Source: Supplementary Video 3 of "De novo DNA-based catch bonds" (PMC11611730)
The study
The authors build short DNA duplexes and test how bonds made from them behave under force. There are no cells: streptavidin-coated polystyrene particles (1.36 µm diameter) carry one DNA strand, the floor of a microfluidic channel carries its partner, and flow pulls on the particles held by these bonds.

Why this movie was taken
It shows the control bond, a simple 7-nucleotide DNA duplex (the "slip-bond" control, strands SB-1 and SB-2), in the rolling adhesion assay. Brightfield close-ups, 40x objective, at 20 °C. Left panel: wall shear rate 400 s-1; right panel: 667 s-1. Overlays come from tracking software: yellow lines are particle traces; a green circle marks a tracked particle in a rolling regime, a red circle one in a stopping regime (velocity threshold 0.5 µm/s). Out-of-focus particles may drift past untracked. Recorded at 60 frames per second; the 164 movie frames are about 0.17 s apart, and the printed clock runs from 0.00 to 27.71 s. Scale bars 20 µm.

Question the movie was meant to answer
How do particles held by the control bond move at each of the two shear rates?

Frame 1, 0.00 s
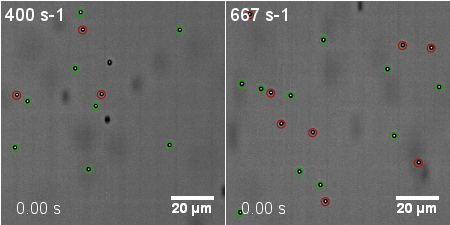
Each streptavidin-coated particle is held to the channel floor by 7-nucleotide DNA duplexes, formed when its strands pair with partners on the floor. Flow drags and turns the particle, loading the duplexes at its trailing edge until they melt, while new ones can pair as fresh surface meets the floor ahead. Rolling is this cycle of breaking and re-forming, much as leukocytes roll on selectins; a particle stops when its bonds outlast the pull. A slip bond lives shorter under higher force. Going from 400 to 667 s⁻¹ raises drag about 1.7-fold (by my estimate, from roughly 6 to 10 pN per particle, with tether forces higher through leverage), so the control should probably roll faster and hold less well, unless more bonds share the load.

At the start, both floors already carry sharply focused particles at the surface, about 11 at the lower shear and 18 at the higher. The tracker classes 3 of the 11 and 8 of the 18 as stopping and the rest as rolling, but a class at one instant cannot tell a lasting arrest from slow, uneven rolling. Unmarked, blurred particles, many smeared along one axis, are probably carried freely above the floor. No traces exist yet, so speeds and bond persistence cannot be judged.

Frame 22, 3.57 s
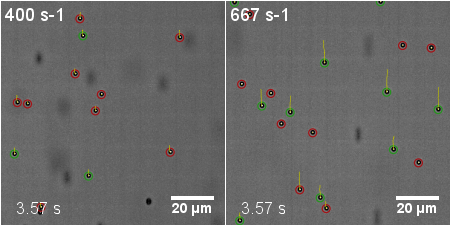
Faster bond turnover at the higher shear probably lets the rolling particles travel farther. At 400 s⁻¹, 10 of the 11 original particles creep about 1 to 3.5 µm downstream in 3.57 s (mostly near 0.8 µm/s); one does not move. The floor there also gains a particle at 0.34 s, absent at 0.17 s, which then creeps about 3 µm, so duplexes can form fast enough to catch a passing particle. At 667 s⁻¹, 10 of 18 roll about 3 to 10 µm (roughly 1 to 3 µm/s). Typical speed thus rises more than the 1.7-fold shear, as expected if force shortens duplex lifetime, though bond number could also differ.

The other eight at 667 s⁻¹ stay put, so many duplexes or nonspecific sticking probably hold them. Movers also arrest: one creeper at 400 s⁻¹ halts at about 2.0 s and one roller at 667 s⁻¹ at about 2.9 s, and both are still held at 3.57 s. Another roller at 667 s⁻¹ stays nearly still until about 1.4 s, then speeds up and covers over 4 µm in the last 1.2 s, as if a stronger patch of bonds had given way.

The tracker's stopping mark is not lasting arrest: slow rollers switch class repeatedly around 0.5 µm/s, and three particles so marked at the start (two at 400 s⁻¹, one at 667 s⁻¹) rolled on.

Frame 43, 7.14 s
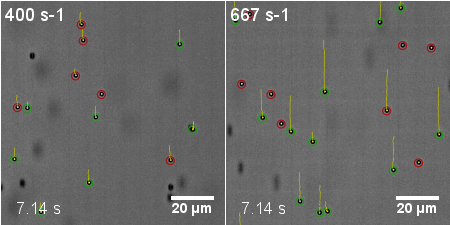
Two long arrests end without detachment, one at each shear. A creeper at 400 s⁻¹ that has not moved since about 2.0 s creeps again from about 6.0 s, after nearly 4 s. A roller at 667 s⁻¹ held since about 2.9 s rolls on from about 6.4 s, as another roller draws level roughly 3 µm away; the timing may be coincidence. Several duplexes probably shared each load until enough melted, and permanent sticking is ruled out for both.

The lower-shear floor also captures a particle: passing near the floor at 3.91 s, it is held about 20 µm downstream by 4.08 s and then rolls about 3 µm, so binding took under 0.2 s. The other creepers there move about 2 to 4 µm (mostly 0.6 to 1 µm/s), and one stays fixed.

At 667 s⁻¹, ten continuous rollers cover about 5.5 to 14 µm, typically near 2.5 µm/s. This supports faster turnover under load, roughly threefold for a 1.7-fold rise in shear. The fastest more than doubles its pace in the last 0.7 s, probably when few bonds hold it. One of the eight fixed particles starts rolling around 5 s and moves about 4 µm, so its arrest too was reversible. The other seven still do not move, so nonspecific sticking remains possible there.

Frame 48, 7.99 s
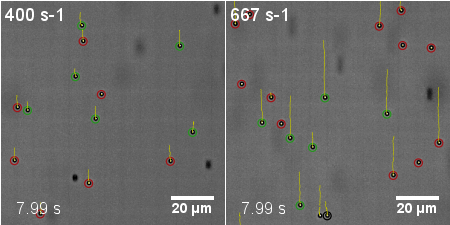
The bonds holding another long-arrested particle at 667 s⁻¹ have let go. Stationary until about 7.0 s, it then rolls about 1.6 µm by 7.99 s, near 2 µm/s and without a visible jump. It was therefore probably held by a cluster of duplexes that melted rather than by permanent sticking, and it kept forming new bonds after release. Six of the original eight remain fixed, so nonspecific adhesion is still possible for those.

The other rollers there advance about 1.2 to 4 µm in 0.85 s (typically 2.5 µm/s). The fastest averages about 4.4 µm/s, most of it between 7.3 and 7.8 s, so a contact can speed up for a few tenths of a second, probably when few duplexes share the load. Two particles leave tracking at the downstream edge but are still visible, so this is not detachment.

At 400 s⁻¹ most particles creep only 0.2 to 1.4 µm. One passing particle appears near focus at 7.48 s and is gone by 7.65 s, so if it touched the floor, no lasting bond formed.

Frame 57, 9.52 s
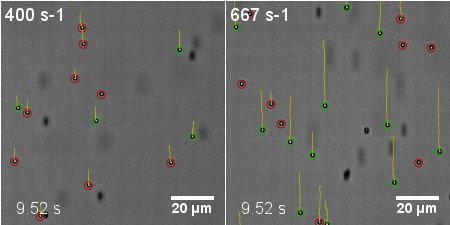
The duplexes keep turning over at a steady average pace, about three times faster at the higher shear. At 667 s⁻¹, 14 rollers advance about 1.6 to 5 µm in 1.53 s (typically 2.4 µm/s). At 400 s⁻¹, 12 particles creep about 0.4 to 2 µm (mostly near 0.7 µm/s) and one stays fixed. The particle released at about 7 s still rolls near 2 µm/s, so its floor contact has become ordinary rolling. The two that had left tracking near the downstream edge also creep on, confirming that they stayed bound.

Another particle enters the 667 s⁻¹ field from upstream around 9.2 s, covering roughly 3 µm in 0.34 s. That is faster than the other rollers but far below free near-wall drift (hundreds of µm/s by my estimate), so few or intermittent bonds probably hold it. Six particles there remain fixed, leaving nonspecific sticking possible.

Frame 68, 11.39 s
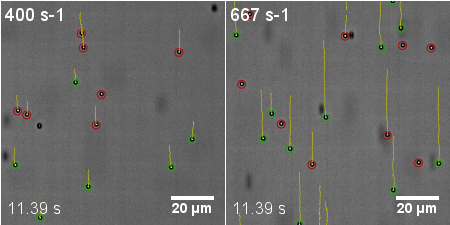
The particle that entered the 667 s⁻¹ field around 9.2 s shows what sparse attachment looks like. It slows and holds still from about 9.69 to 10.03 s, slips about 3.3 µm in the next 0.17 s (leaving a gap in its trace), then continues at 5 to 10 µm/s, about 13 µm in all. Probably only one or a few duplexes hold it at a time, so each melting lets it slip until another pairs. A locally sparse floor is unlikely, because another roller nearby keeps about 2.2 µm/s.

Elsewhere turnover stays steady. The other rollers there advance about 3 to 6.5 µm in 1.87 s (typically 2.4 µm/s), though one roughly doubles its pace after 10.2 s. At 400 s⁻¹, 12 particles creep 0.6 to 2.6 µm (typically 0.8 µm/s), so the threefold difference holds; one of them stops at about 10.5 s and is still held at 11.39 s. Two rollers at 667 s⁻¹ leave at the downstream edge and another enters upstream; no particle visibly detaches mid-field. Six there and one at 400 s⁻¹ remain fixed.

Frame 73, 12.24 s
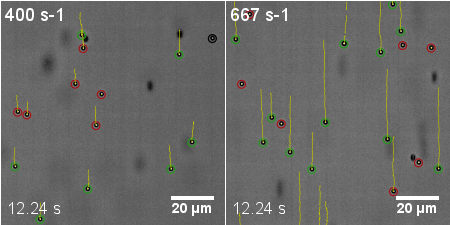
Turnover has halted at two contacts while their neighbours keep going. At 667 s⁻¹, a particle that had rolled about 25 µm advances roughly 0.5 µm, then stays put from 11.56 s through 12.24 s, marked as stopping throughout. At 400 s⁻¹, one creeper does not move at all, a hold that began at about 10.5 s. Several duplexes probably share the load at these contacts, as in the earlier arrests that ended by themselves; nonspecific sticking is also possible, and longer watching would help separate them.

The sparsely held particle at 667 s⁻¹ steps more clearly. It pauses from 11.39 to 11.73 s, then advances about 3.4 µm by 12.24 s, roughly 2 µm of it in one 0.17 s interval, as if a load-bearing duplex had melted and slack was taken up before others paired.

Most other rollers keep their pace, about 2.3 µm/s at 667 s⁻¹ and 0.8 µm/s at 400 s⁻¹. The six and one long-fixed particles remain. A particle first seen near the lower-shear floor at 12.24 s cannot yet be called captured.

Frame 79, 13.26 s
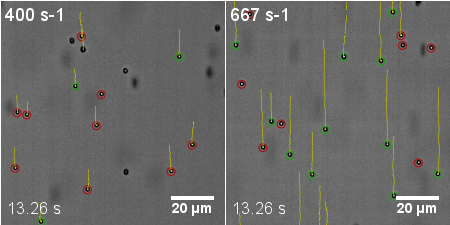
The arrest at 667 s⁻¹ was reversible. The particle that stopped at 11.56 s stays put until about 12.58 s, then rolls roughly 2 µm by 13.26 s, near its neighbours' pace. An arrest of about 1 s ending without detachment fits a few duplexes sharing the load until enough melt, and argues against permanent sticking there. Another roller nearly halts from about 12.75 to 13.09 s before moving again, probably a briefer version of the same thing.

The sparsely held particle covers about 6 µm in 1.02 s, with another pause near 13 s. The other rollers advance about 1.2 to 4 µm (typically 2.5 µm/s).

At 400 s⁻¹, nine particles creep up to 1.4 µm, but three earlier creepers barely advance (0.3 µm or less), so slow unbinding or nonspecific sticking could hold them. The particle seen near the floor there at 12.24 s is gone from that spot by 12.41 s, so no lasting capture followed. The six and one long-fixed particles remain.

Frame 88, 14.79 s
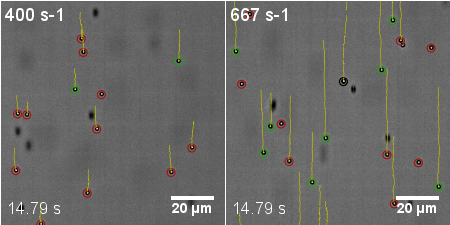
The bonds on the sparsely held particle at 667 s⁻¹ are giving way most quickly. It slips about 3 µm by 13.60 s and stays in place until about 13.94 s. It then covers nearly 9 µm by 14.79 s, near 10 µm/s, and the tracker ends by giving it neither rolling nor stopping class. One or a few duplexes probably held the pause, and after they melted, replacements paired only briefly. It is still at the floor, so it has not visibly detached.

Other rollers there advance about 2 to 6 µm (typically 2.4 µm/s). One closes to roughly 2.5 µm, centre to centre, from a fixed particle and slows after 14.1 s. The two are not yet touching, so the neighbour may be disturbing the flow, but several shared duplexes would also explain this. All six long-fixed particles remain.

At 400 s⁻¹, most creep 0.7 to 2 µm (about 0.8 to 1 µm/s), one moves only 0.4 µm, and one of two neighbouring particles does not move at all; its arrest has now lasted over 4 s, so its duplexes are either many or not the only hold. Particles that pass near focus leave without lasting capture.

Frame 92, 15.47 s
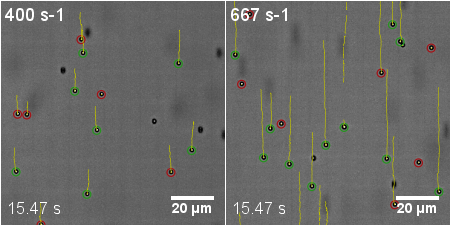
The sparsely attached particle at 667 s⁻¹ loses nearly all its hold, and then the floor catches it again. It jumps about 15 µm between 14.79 and 14.96 s (near 90 µm/s on average) and another 4 µm by 15.13 s. It then rolls about 2 µm by 15.47 s, near 5 µm/s. The tracker drops the old trace and starts a new one, but the particle stays in the same flow line, so it is probably the same one. The last duplexes probably melted and it drifted freely for a fraction of the jump, until fresh pairing stopped it. So a 7-nucleotide bond can fail completely under load yet be replaced within about 0.2 s.

Most other rollers there advance 1.2 to 3.3 µm (near 2.8 µm/s); two move 0.5 µm or less, including the one beside the fixed neighbour. At 400 s⁻¹ most creep 0.4 to 1.2 µm, and three do not measurably advance. A sharply focused newcomer appears there only at 15.47 s, so capture is undecided. The six and one long-fixed particles remain.

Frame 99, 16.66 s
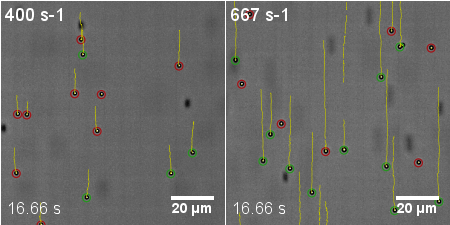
The recaptured, sparsely held particle at 667 s⁻¹ now keeps its hold on the floor. It advances about 11 µm in 1.19 s, near 9 µm/s, without another long jump or clear pause. New duplexes therefore probably pair soon after old ones melt, but still too few at once to slow it to its neighbours' pace.

Both rollers that had nearly stopped there are moving again. The one beside the fixed particle creeps about 2.3 µm and slides past it at roughly one particle diameter, apparently touching, without dislodging it. Its arrest was thus reversible, though bond melting and relief from the neighbour's disturbance cannot be separated. The other rollers advance about 1.6 to 4.7 µm (typically 2.3 µm/s).

At 400 s⁻¹, eight particles creep 0.4 to 1.6 µm (near 0.9 µm/s), while four former creepers do not measurably advance, one of them only since about 15.3 s. Halted contacts are thus common at the lower shear, where long-lived multiple bonds or sticking remain possible. The sharply focused newcomer is gone by 15.64 s, so it was not captured. The six and one long-fixed particles remain.

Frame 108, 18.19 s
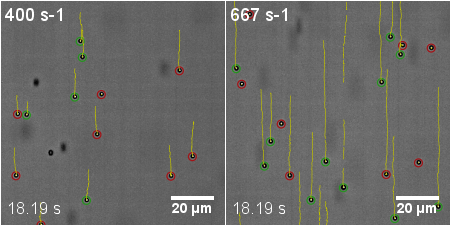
The sparsely held particle at 667 s⁻¹ again nearly loses its hold. It rolls about 4 µm by 17.17 s, then slips roughly 5 µm in 0.17 s (near 30 µm/s), leaving a gap in its trace, before settling near 10 µm/s. The last load-bearing duplexes probably melted together there, and new ones caught the particle sooner than in its 15 µm jump. Its average, near 11 µm/s, is no slower than before, so it has not built up more bonds.

The roller that had stalled beside a fixed particle now clears it and advances 3.6 µm, back at normal pace. Its neighbour never moves, so that hold is far stronger. Another roller there moves about 4 µm by 17.34 s and then holds still through 18.19 s. The other rollers cover 2 to 5 µm (typically 2.2 µm/s).

At 400 s⁻¹, nine particles creep 0.7 to 2.3 µm (near 0.9 µm/s). One of them had been arrested for about 2 s and resumed at about 17.5 s, so that hold was reversible. Three former creepers remain arrested, two of them side by side about 4 µm apart, perhaps on a stickier patch. The six and one long-fixed particles remain.

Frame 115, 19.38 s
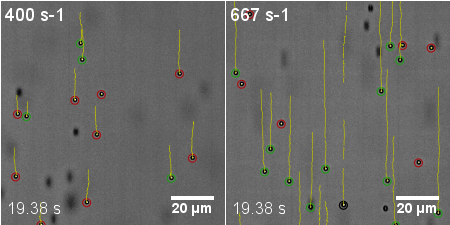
One of the two side-by-side arrested particles at 400 s⁻¹ has begun to creep again, after nearly 8 s without moving. It advances about 0.7 µm, mostly by 18.70 s, then almost halts, while its neighbour about 4 µm away stays put. The short slip suggests that some of its duplexes melted and others took up the load. It weakens my idea of one sticky patch holding both and argues against permanent sticking for this particle, though neither is excluded for its neighbour or the third arrested one. The other creepers there advance 0.2 to 1.6 µm (typically 0.8 µm/s); one stops at about 18.9 s.

At 667 s⁻¹ the sparsely held particle stays within about 0.3 µm from 18.36 to 18.70 s, then covers roughly 6.5 µm by 19.38 s, near 10 µm/s. Its average falls to about 7 µm/s because of this pause; its moving pace has not fallen, so it probably still has few bonds at a time. The roller that was holding still at 18.19 s lets go at about 18.4 s, and no other roller arrests; they advance 2.1 to 4.4 µm (typically 2.6 µm/s). The six and one long-fixed particles remain.

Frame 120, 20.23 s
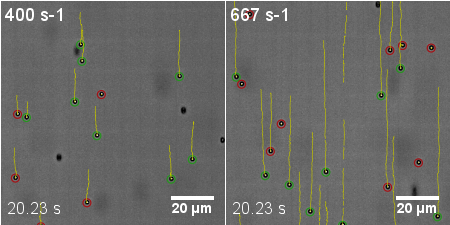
The sparsely held particle at 667 s⁻¹ reaches the downstream edge still bound, with its duplexes now turning over without a visible pause or long slip. It makes even advances of about 2 µm per 0.17 s (10 to 13 µm/s) until about 20.06 s. Since about 9.2 s it has crossed the roughly 100 µm field at nearly 10 µm/s, about four times its neighbours' pace. Fast motion over so much floor points to the particle itself, which probably carries fewer accessible DNA strands.

The other rollers there advance about 1.1 to 3.7 µm in 0.85 s (typically 2.2 µm/s), and none arrests.

At 400 s⁻¹, the side-by-side particle that had slipped and almost halted creeps another 0.5 µm, so its bonds are turning over again, though slowly; its neighbour stays put. Another particle, near the downstream edge, barely advances. Most others creep 0.4 to 1.2 µm (near 0.7 µm/s), keeping the difference about threefold. The six and one long-fixed particles remain.

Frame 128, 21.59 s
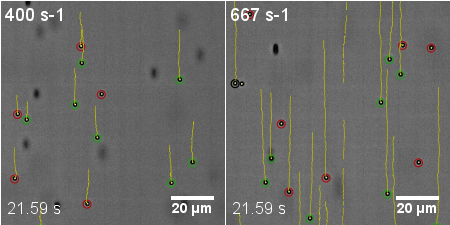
Bond turnover on the recovering side-by-side particle at 400 s⁻¹ is back near its normal pace. It creeps about 1.1 µm in 1.36 s (0.8 µm/s), with a short hold from about 20.91 to 21.42 s. Its arrest was therefore fully reversible, as expected if shared duplexes melt one by one. The third long-arrested particle, at the downstream edge, is also creeping again, about 1 µm as it passes out of view, so it was not permanently stuck; only the side-by-side neighbour still does not measurably advance. Another particle near that edge stays put until 21.42 s, then slips about 0.5 µm. The other creepers there advance 0.3 to 1.9 µm (near 0.8 µm/s).

At 667 s⁻¹ a roller draws level with a fixed particle, about 3 µm away centre to centre, without slowing (about 3 µm at 2.2 µm/s). The tracker gives it no class here, but it has not detached. A nearby particle thus does not by itself stall rolling, although the earlier stalled roller was closer. The other rollers advance 2.8 to 4.4 µm (typically 2.5 µm/s), keeping the difference near threefold. The sparsely held particle has left the field. The six and one long-fixed particles remain.

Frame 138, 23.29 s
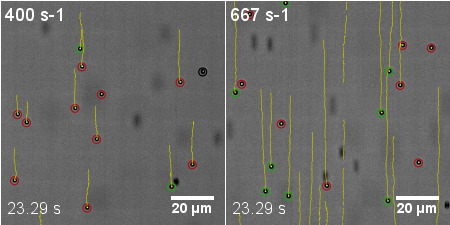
The roller at 667 s⁻¹ that had drawn level with a fixed particle goes past it with no pause, so its duplexes kept turning over. It covers about 4.2 µm in 1.70 s (2.5 µm/s) while the fixed particle stays put, which supports the view that a neighbour 3 µm away neither blocks rolling nor is freed by it.

Another roller there loses pace: it creeps just over 1 µm until 22.95 s (under 1 µm/s), then moves more than half as far again in the last 0.34 s. Several duplexes probably shared its load until enough melted. The rest advance 3.3 to 5.6 µm (typically 2.4 µm/s); one leaves downstream and another enters upstream.

At 400 s⁻¹, ten particles creep 0.7 to 1.9 µm (typically 0.8 µm/s). Apart from the long-fixed particle, only the side-by-side neighbour does not advance; the other long-arrested particle is no longer in view, having crept out at the downstream edge by about 21.8 s. A newcomer near focus appears only at 23.29 s, so capture is undecided. The six and one long-fixed particles remain.

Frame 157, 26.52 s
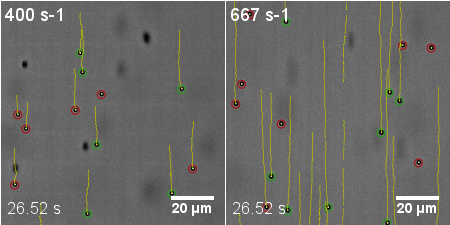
One creeper at 400 s⁻¹ shows how the same contact can hold and then let go. It stays put from 23.29 to about 24.3 s, then creeps roughly 3 µm by 26.52 s (about 1.4 µm/s, faster than its neighbours). Several duplexes probably shared the load until enough melted, leaving fewer to slow it. Another there is almost arrested, moving about 0.9 µm in 3.23 s, roughly half of that in the last 0.5 s. The other creepers advance 1.9 to 3 µm (typically 0.8 µm/s). The still-arrested side-by-side particle does not move, so sticking remains possible. The newcomer was gone by 23.80 s, so it was not captured.

At 667 s⁻¹, rollers advance about 4.5 to 10 µm (typically 2.5 µm/s), keeping the difference near threefold. Even the slowest two still average about 1.4 and 1.6 µm/s, so pace varies between particles, probably with bond number. None arrests lastingly or visibly detaches. The six and one long-fixed particles remain.

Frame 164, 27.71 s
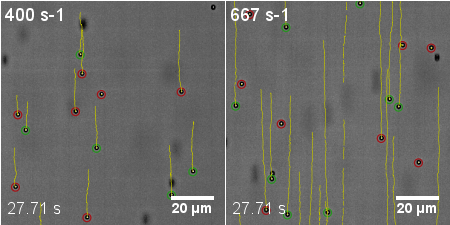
At 667 s⁻¹ two rollers briefly hold fast, probably because several duplexes share the load. The roller that had passed a fixed particle stays put until 26.86 s, slips about 0.8 µm by 27.37 s and then holds again. The fixed particle is by then some 9 µm behind, so it is unlikely to be the cause. The other advances about 1.2 µm by 27.20 s, then stops for the last 0.5 s, too late to see whether it recovers. The rest mostly move 1.4 to 3.3 µm in 1.19 s (typically 2.2 µm/s); one leaves downstream and another enters upstream.

At 400 s⁻¹ ten particles creep 0.7 to 1.6 µm (typically 0.8 µm/s), while the side-by-side particle stays arrested. The six and one long-fixed particles never moved, so nonspecific sticking remains possible.

The control bond thus supports slow rolling at 400 s⁻¹ and roughly threefold faster rolling at 667 s⁻¹, with reversible pauses at both. This fits slip-bond turnover, though duplex lifetimes and bond numbers were not measured here.

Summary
DNA strands on each particle pair with partners on the channel floor as 7-nucleotide duplexes. Flow loads them until they melt, presumably at the trailing side, while fresh surface forms new ones. The particle rolls as long as this turnover continues.

From 0 to 27.71 s, most particles at 400 s⁻¹ crept near 0.8 µm/s, and most at 667 s⁻¹ rolled at 2 to 3 µm/s. Arrests began and ended at both shears. At 400 s⁻¹, creepers were held for about 4 s (2.0–6.0 s), nearly 8 s (10.5–18.2 s, one of two side-by-side particles) and nearly 5 s (15.3–20.1 s) before moving again; the other side-by-side particle stayed almost still from about 15.5 s to the end. At 667 s⁻¹, two initially fixed particles began rolling (about 5 and 7 s), and two rollers were held from about 2.9 to 6.3 s and from 11.56 to 12.58 s. The 400 s⁻¹ floor captured passing particles at 0.34 and 4.08 s. One weakly held particle at 667 s⁻¹ crossed the field from 9.2 to 20.2 s near 10 µm/s, jumping about 15 µm at 14.79–14.96 s before being recaptured. Six particles at 667 s⁻¹ and one at 400 s⁻¹ never moved.

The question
The movie answers clearly how particles move in these two fields. Control-bond particles mostly roll at both shear rates, about threefold faster at 667 s⁻¹ for a 1.7-fold rise in shear. Movement at 400 s⁻¹ is more stop-and-go: movers there spend roughly a fifth of the time in complete holds of about 1 s or more, against about 2% at 667 s⁻¹. Leaving those holds out still leaves a speed difference of about 2.6-fold. The traces at 9.52, 20.23 and 27.71 s show it best: over the whole movie, continuously tracked particles at 400 s⁻¹ mostly cover about 18–29 µm, while rollers that stay in view at 667 s⁻¹ cover about 55–80 µm. Higher shear did not bring general arrest. The companion catch-bond movie shows the opposite trend: about half its particles creep 2–6 µm at 400 s⁻¹, and nearly all stay put at 667 s⁻¹.

It answers only partly why. Faster motion and shorter holds fit slip-bond behaviour, and 8–9-nucleotide duplexes do unbind faster as tension rises from 2 to 6 pN (PMC10123125). But force per duplex, lifetime and bond number were not measured, and one field per shear rate gives no replication. Single stopping marks are unreliable at 400 s⁻¹, where normal creep lies close to the 0.5 µm/s threshold.

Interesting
1. One particle at 667 s⁻¹ kept about four times its neighbours' pace across roughly 100 µm of floor, with pauses and jumps. It probably carries few accessible strands, so single melting events show up as steps, much as a rolling neutrophil jumps forward when one load-bearing tether breaks (PMC4928115). I am moderately confident. Particles with graded, fluorescently measured strand density should reproduce this.

2. Movers arrested for about 1 to 8 s and then resumed without detaching, longer and more often at the lower shear. Shared loading may therefore make ordinary slip bonds hold transiently, which could resemble stronger adhesion. Reversibility is certain for several particles; the cause is less so. Pause durations could be compared across strand densities, with non-complementary strands as a control.

3. Six particles at 667 s⁻¹ never moved, against one at 400 s⁻¹. Nonspecific sticking or very dense bonding could explain them, and the unequal counts may be chance. My confidence in either cause is low. Adding competitor strands or warming above duplex melting should release DNA-held particles but leave nonspecifically stuck ones.

